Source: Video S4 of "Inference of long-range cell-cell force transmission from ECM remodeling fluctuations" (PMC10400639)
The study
The authors combine finite-element simulations with live 3D confocal imaging of cells embedded in fibrin gels, and develop a computational way to ask whether neighbouring cells interact mechanically through the extracellular matrix.

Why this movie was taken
It is an example of a pair of untreated 3T3 fibroblasts near each other in the gel, to compare with a single cell filmed separately. Green is GFP-actin, marking the cells; grey is fibrin labelled with Alexa Fluor 546, whose brightness is used as a proxy for fibre density. Single panel, a side view: the horizontal direction follows the line joining the two cell centres and the vertical is the microscope's axial direction (arrow, Z'). Each frame averages slices through about 15 µm of depth, with axial pixels interpolated. The stated pair distance is 117 µm. Part of another green object at the lower right is not identified by the paper. One frame every 15 min, clock printed from 0 to 255 min; imaging began roughly 30 min after the experiment was set up. Scale bar 15 µm.

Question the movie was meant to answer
What happens, if anything, to the fibrin around and between two neighbouring fibroblasts over about four hours?

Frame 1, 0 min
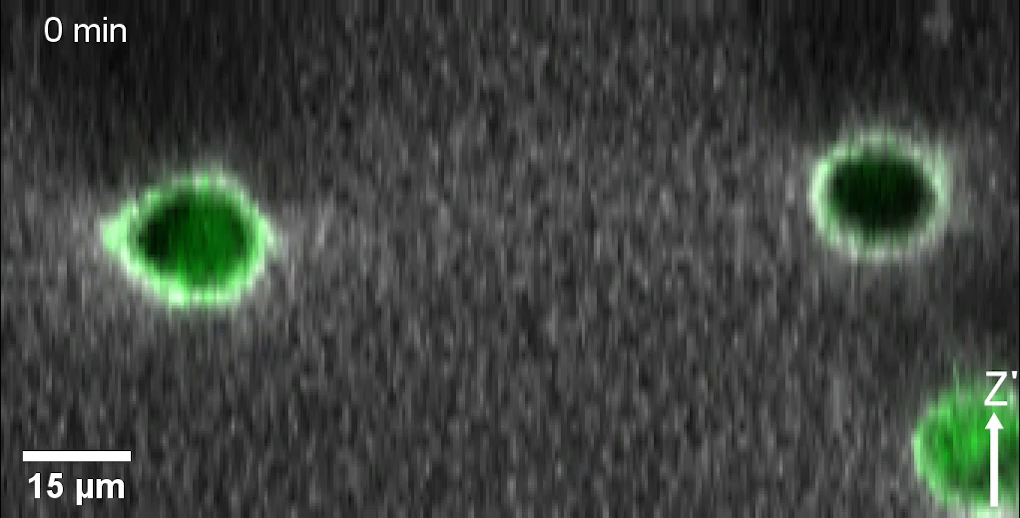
Two 3T3 fibroblasts sit in a soft fibrin network, separated by several cell diameters. A fibroblast normally extends actin-rich protrusions, grips fibres through integrins and pulls with actomyosin. Fibrin fibres buckle under compression and stiffen and align under tension, so pulling can draw fibres toward the cell and carry strain much farther than in a simple elastic material. If two cells' strain fields overlap, the fibres between them can be recruited into a dense, aligned band, a possible route for mechanical communication. The labelled fibrin tests this by reporting local fibre density.

At the start both cells are still mostly rounded, with GFP-actin concentrated in a cortical shell. The left cell has begun to polarise: its actin tapers into a short point on the outward side and a smaller one toward its neighbour, and fibrin looks slightly brighter beside these tips. That may be early pulling during the roughly 30 min before imaging. The right cell is smoother, with a pale rim where fibrin and actin signals overlap, perhaps fibrin gathered at its surface. Between them the fibrin is speckled but broadly even, with no band. The darker gel above both cells cannot be read as depletion, since optical shading could produce it. A third actin-positive body, probably another cell, lies below the right one and could also pull on this gel.

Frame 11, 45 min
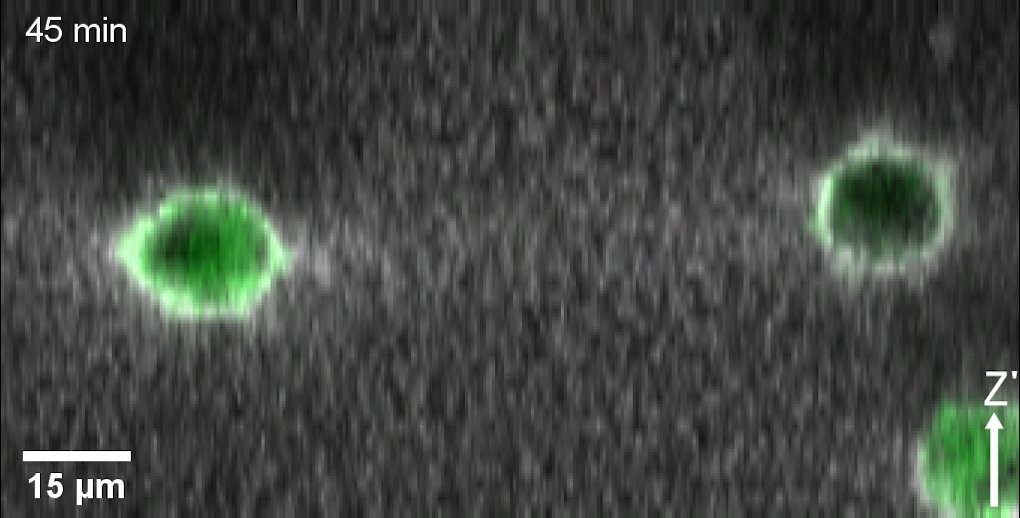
The left fibroblast is beginning to work the fibrin on its neighbour-facing side. Its inward actin tip sharpens and advances about 2 µm, while the outward point draws in by a similar amount, so the cell moves slightly without lengthening much. Part of this may be passive, because fibrin texture in the gap shifts about 1 µm the same way. The interior of both cells looks brighter, but mainly because more fibrin signal falls within the averaged depth; GFP-actin itself rises little, so there is no good sign of actin redistributing toward the neighbour.

Just ahead of the left cell's inner tip, fibrin brightens by roughly a tenth into a small patch, as expected if integrin-bound fibres are being reeled in by actomyosin. Fibrin is also brighter beside the outward tip, so the pull is probably two-ended rather than aimed only at the neighbour.

The right cell stays rounded, with faint fibrin brightening on its inner side. The middle of the gap remains even: densification is local, with no bridge yet. All three cells sink together by about 2 µm, which suggests gel settling or stage drift, not migration.

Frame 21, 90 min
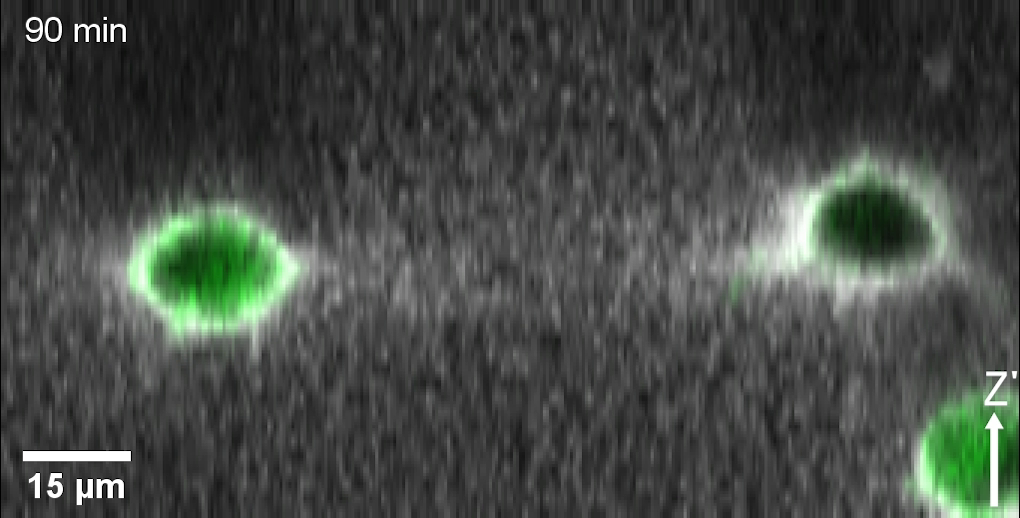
The right fibroblast now polarises toward its neighbour and begins to pull. By 60 min GFP-actin appears several micrometres beyond its inner-lower edge, probably the end of a protrusion too thin to fill the averaged depth, and by 90 min it reaches about 10 µm. Fibrin between this actin and the cell body thickens from the same time point and keeps thickening, most strongly beside the body from 75 to 90 min. Actin and fibrin rising together fits a protrusion that grips fibres and draws them in by actomyosin contraction, although 15 min sampling cannot show which comes first. A short actin spike also appears on the cell's underside at 60 min and is nearly gone by 90, and a faint process appears on its outer-lower side while the body flattens, so its probing is not purely neighbour-directed.

The left cell keeps its inner point while its outer one blunts. Slightly brighter fibrin extends into the gap from both cells, by similar amounts a quarter of the way in from each side, but is barely distinct midway, so a bridge remains tentative.

Both cells sink about 2 µm, a speck high in the gel nearer 5 µm, and the third cell hardly at all. This favours vertical gel compaction over the simple stage drift considered earlier.

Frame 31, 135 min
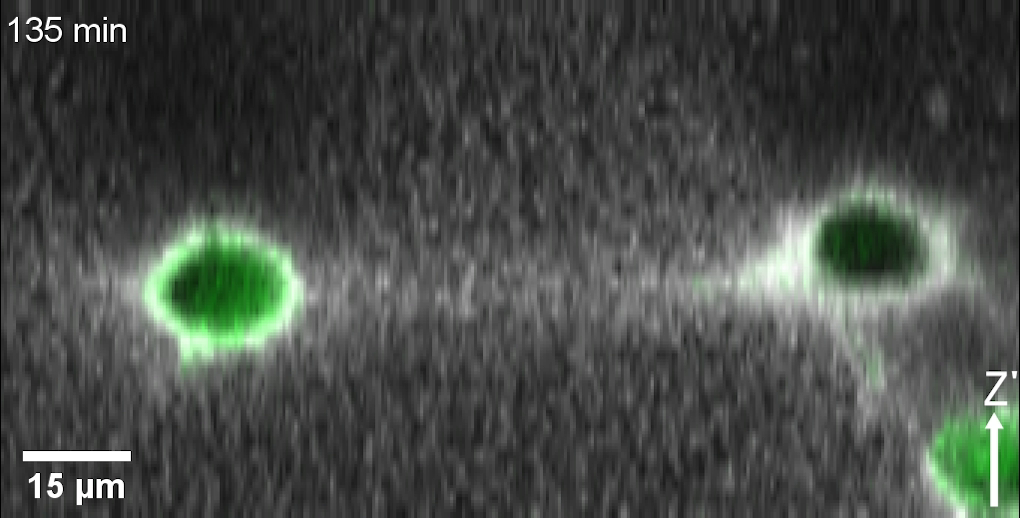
The right fibroblast is strengthening its pull along the axis to its neighbour. Its inner protrusion lengthens: faint GFP-actin now lies about 16 µm from the body, up from 10, and the protrusion swings almost into line with the left cell. Fibrin behind this tip condenses into a brighter, tapering wedge, consistent with actomyosin drawing in and aligning gripped fibres, though individual fibres are not resolved.

From 105 min a faint fibrin band crosses the gap, and it persists, so a bridge is more credible now. It is strongest near the right cell. The left cell makes no comparable protrusion: its outer edge draws in about 2 µm, its inner point blunts, and only a small actin spur grows underneath. Yet fibrin just inside its inner edge is also brighter than at 90 min, so it is probably pulling too. The bridge is likely a shared product, with the larger share from the right cell.

The right cell also sends a second actin process downward, faint at 120 min and clear by 135, with fibrin along it. It heads roughly toward the third cell, so its traction is not exclusive to this pair. Vertical compaction continues, but alone would not explain a band confined to the axis.

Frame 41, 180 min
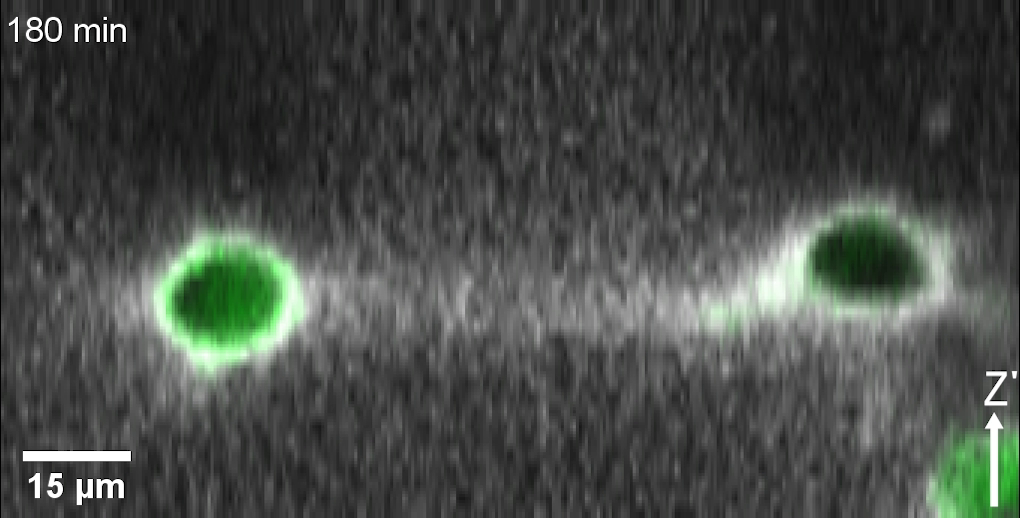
The right fibroblast keeps its traction on the neighbour-facing protrusion while the downward one drops from view. Actin in the downward process weakens at 150 min, is a short stub by 165 and is not detectable at 180; the process may have retracted or left the averaged depth. A diffuse fibrin streak remains there, suggesting that fibres stay partly rearranged.

The inner protrusion has stopped lengthening, reaching roughly 14 µm, but actin gathers into a brighter patch near its tip by 165 min. That could be a strengthened adhesion site; the protrusion is probably holding and hauling fibrin rather than exploring. The fibrin band is now brighter and nearly continuous across the gap, still strongest on the right cell's side, so a bridge is well supported.

The left fibroblast rounds further: its outer edge draws in another 1.5 µm and its lower spur, longest at 165 min, shortens by 180. Fibrin beside its inner edge brightens again, so it may anchor the band or pull weakly, but it shows no protrusive response to the neighbour's pull.

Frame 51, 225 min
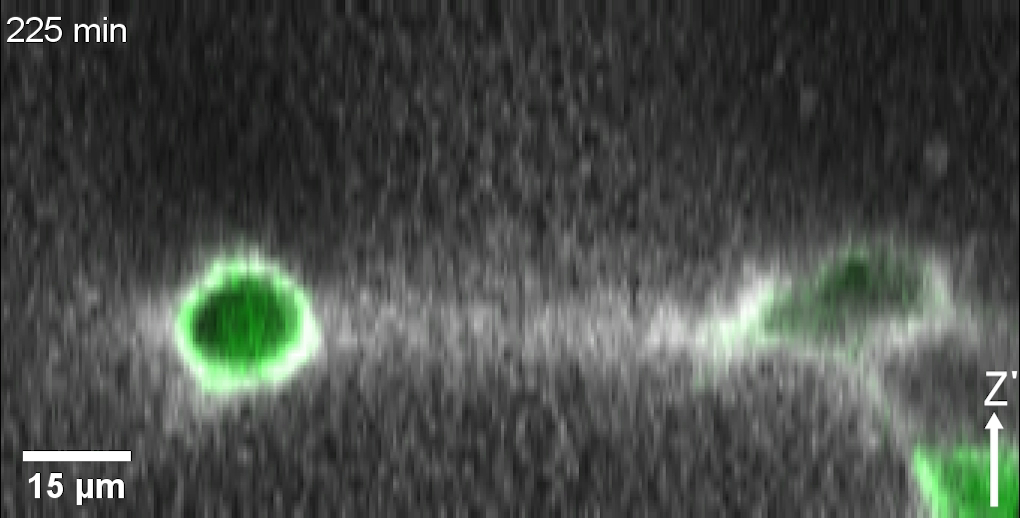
The right fibroblast is changing from a rounded cell with a thin protrusion into a spread, elongated one. After 195 min its body fills the base of the neighbour-facing protrusion, advancing about 6 µm while its outer edge stays put. Fibrin signal, previously excluded from the rounded body, now fills much of its old outline, while GFP-actin there does not rise. The cell has probably thinned or partly left that part of the averaged depth as it moves forward, so gel around it is averaged in. Dense fibrin caps this front and the band across the gap brightens, consistent with continued hauling of fibres. By 225 min a short actin-tipped process also starts obliquely downward from the front.

The left fibroblast shifts about 2 µm toward its neighbour without extending an inner protrusion. Fibrin in the gap shifts a similar distance in the same direction, so the cell may be carried along with the gel, though slow migration or a drift of the view cannot be excluded.

Thin actin reappears in the right cell's downward process at 195 min, along the old fibrin streak. By 225 min a fibrin strand reaches the third cell, whose actin has become angular with a bright corner where they meet. Probably a second mechanical link is forming. Vertical compaction continues, by about 3–5 µm.

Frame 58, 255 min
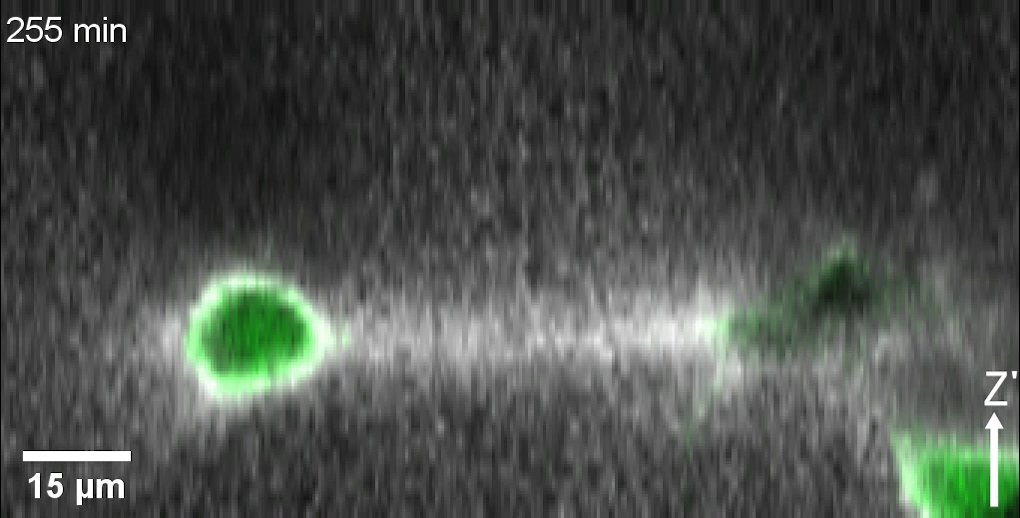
The two fibroblasts are now both engaged with a shared, densified fibrin tract. The band brightens along its whole length and sharpens against the surrounding gel, including midway, where fibrin is now more than twice as bright as at the start. Both cells are probably hauling and aligning its fibres, though tension itself is not measured.

The left fibroblast now protrudes along the tract: a small actin tip, faint at 240 min, extends 2–3 µm along the band by 255 min, as the body shifts about 2 µm inward and flattens. Guidance by the stiffened, aligned fibrin is plausible, but one pair cannot rule out spontaneous polarisation.

The right fibroblast advances its front another 5 µm toward the neighbour while its outer actin and fibrin rim fade, suggesting rear release. A compact fibrin-free, GFP-actin-poor region, possibly the thick part of the cell around the nucleus, stays behind. The oblique process from the front lengthens to its clearest at 240 min, with fibrin gathered at its base, and is fainter by 255, so it may be a brief side probe.

The strand to the third cell blurs by 255 min although that cell's corner moves inward, so the second link remains uncertain.

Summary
Fibroblasts grip fibrin through integrins and pull it with actomyosin; fibres can then condense and align between neighbouring pulling cells. Here two mostly rounded cells start in nearly even fibrin, with slight brightening beside the left cell's tips (0 min). Fibrin first brightens further beside the left cell's inner tip (45 min). The right cell then makes the larger visible effort: GFP-actin appears beyond its body at 60 min, and fibrin thickens around it from the same time, strongly by 90 min. By 135 min the protrusion lies nearly on the pair axis with a fibrin wedge at its base, and a faint band, first seen at 105 min, crosses the gap. The band is nearly continuous by 180 min, brighter at 225 min and sharpest at 255 min. After 195 min the right cell's body spreads into its protrusion and its rear fades. The left cell draws in its outer edge, shifts inward roughly with the surrounding gel, and extends a distinct tip along the band only at 240–255 min. A downward process toward the third cell comes and goes, leaving an uncertain second link. Vertical gel compaction accompanies all this.

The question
The movie answers partly. It clearly shows that fibrin densifies beside both cells and then between them: the gap is even at 0 min, locally denser at both ends and most near the right cell at 90 min, faintly bridged at 135 min, and joined by a bright band at 225 and 255 min. Midway fibrin signal more than doubles, while fibrin just outside the left cell gains about 45% and the gel farther out does not brighten, so remodelling favours the pair axis. In the companion movie of a pair without a band, the cells sink by a similar 11–15 µm while gap fibrin stays unchanged, so sinking alone does not make a band; the single-cell movie shows no long band either. It does not establish mechanical communication. Force is not measured, fibres are not resolved, and the left cell's late tip could be spontaneous. The closing gap and third cell may contribute. More pairs and contractility inhibition are needed.

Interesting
1. The partners contribute unequally, but both contribute. The right cell builds a long protrusion and a dense fibrin wedge; the left makes only small points and a spur, yet fibrin beside its inner edge rises from early on, and its distinct tip comes after the band. One more active cell might help build a track that later guides a quieter one; in other work isolated fibroblasts grew protrusions along such tethers toward each other (reviewed in PMC11244807). The asymmetry in protrusion is clear, guidance speculative. Test: inhibit or laser-ablate one cell, or cut the band, and score the other's protrusions across many pairs.

2. Fibrin may retain a trace of earlier pulling. The downward actin was undetectable at 180 min, a diffuse streak remained, and actin returned along it by 195 min. Fibrin mechanics can depend strongly on deformation history (PMC8586441), so lasting rearrangement could steer later protrusions. Confidence is moderate to low, because actin could have left the averaged depth. Test: full-volume imaging, then relaxing the cells and measuring fibre recovery.

3. The gel compacts vertically. The pair sinks about 13–16 µm and a higher speck about 23 µm, while the third cell and the gel below sink less. Differential sinking is fairly certain; its cause, cellular traction or passive settling, is not, and a pair without a band sinks too. Compaction could alter baseline density. Test: bead tracking in cell-free and myosin-inhibited gels.

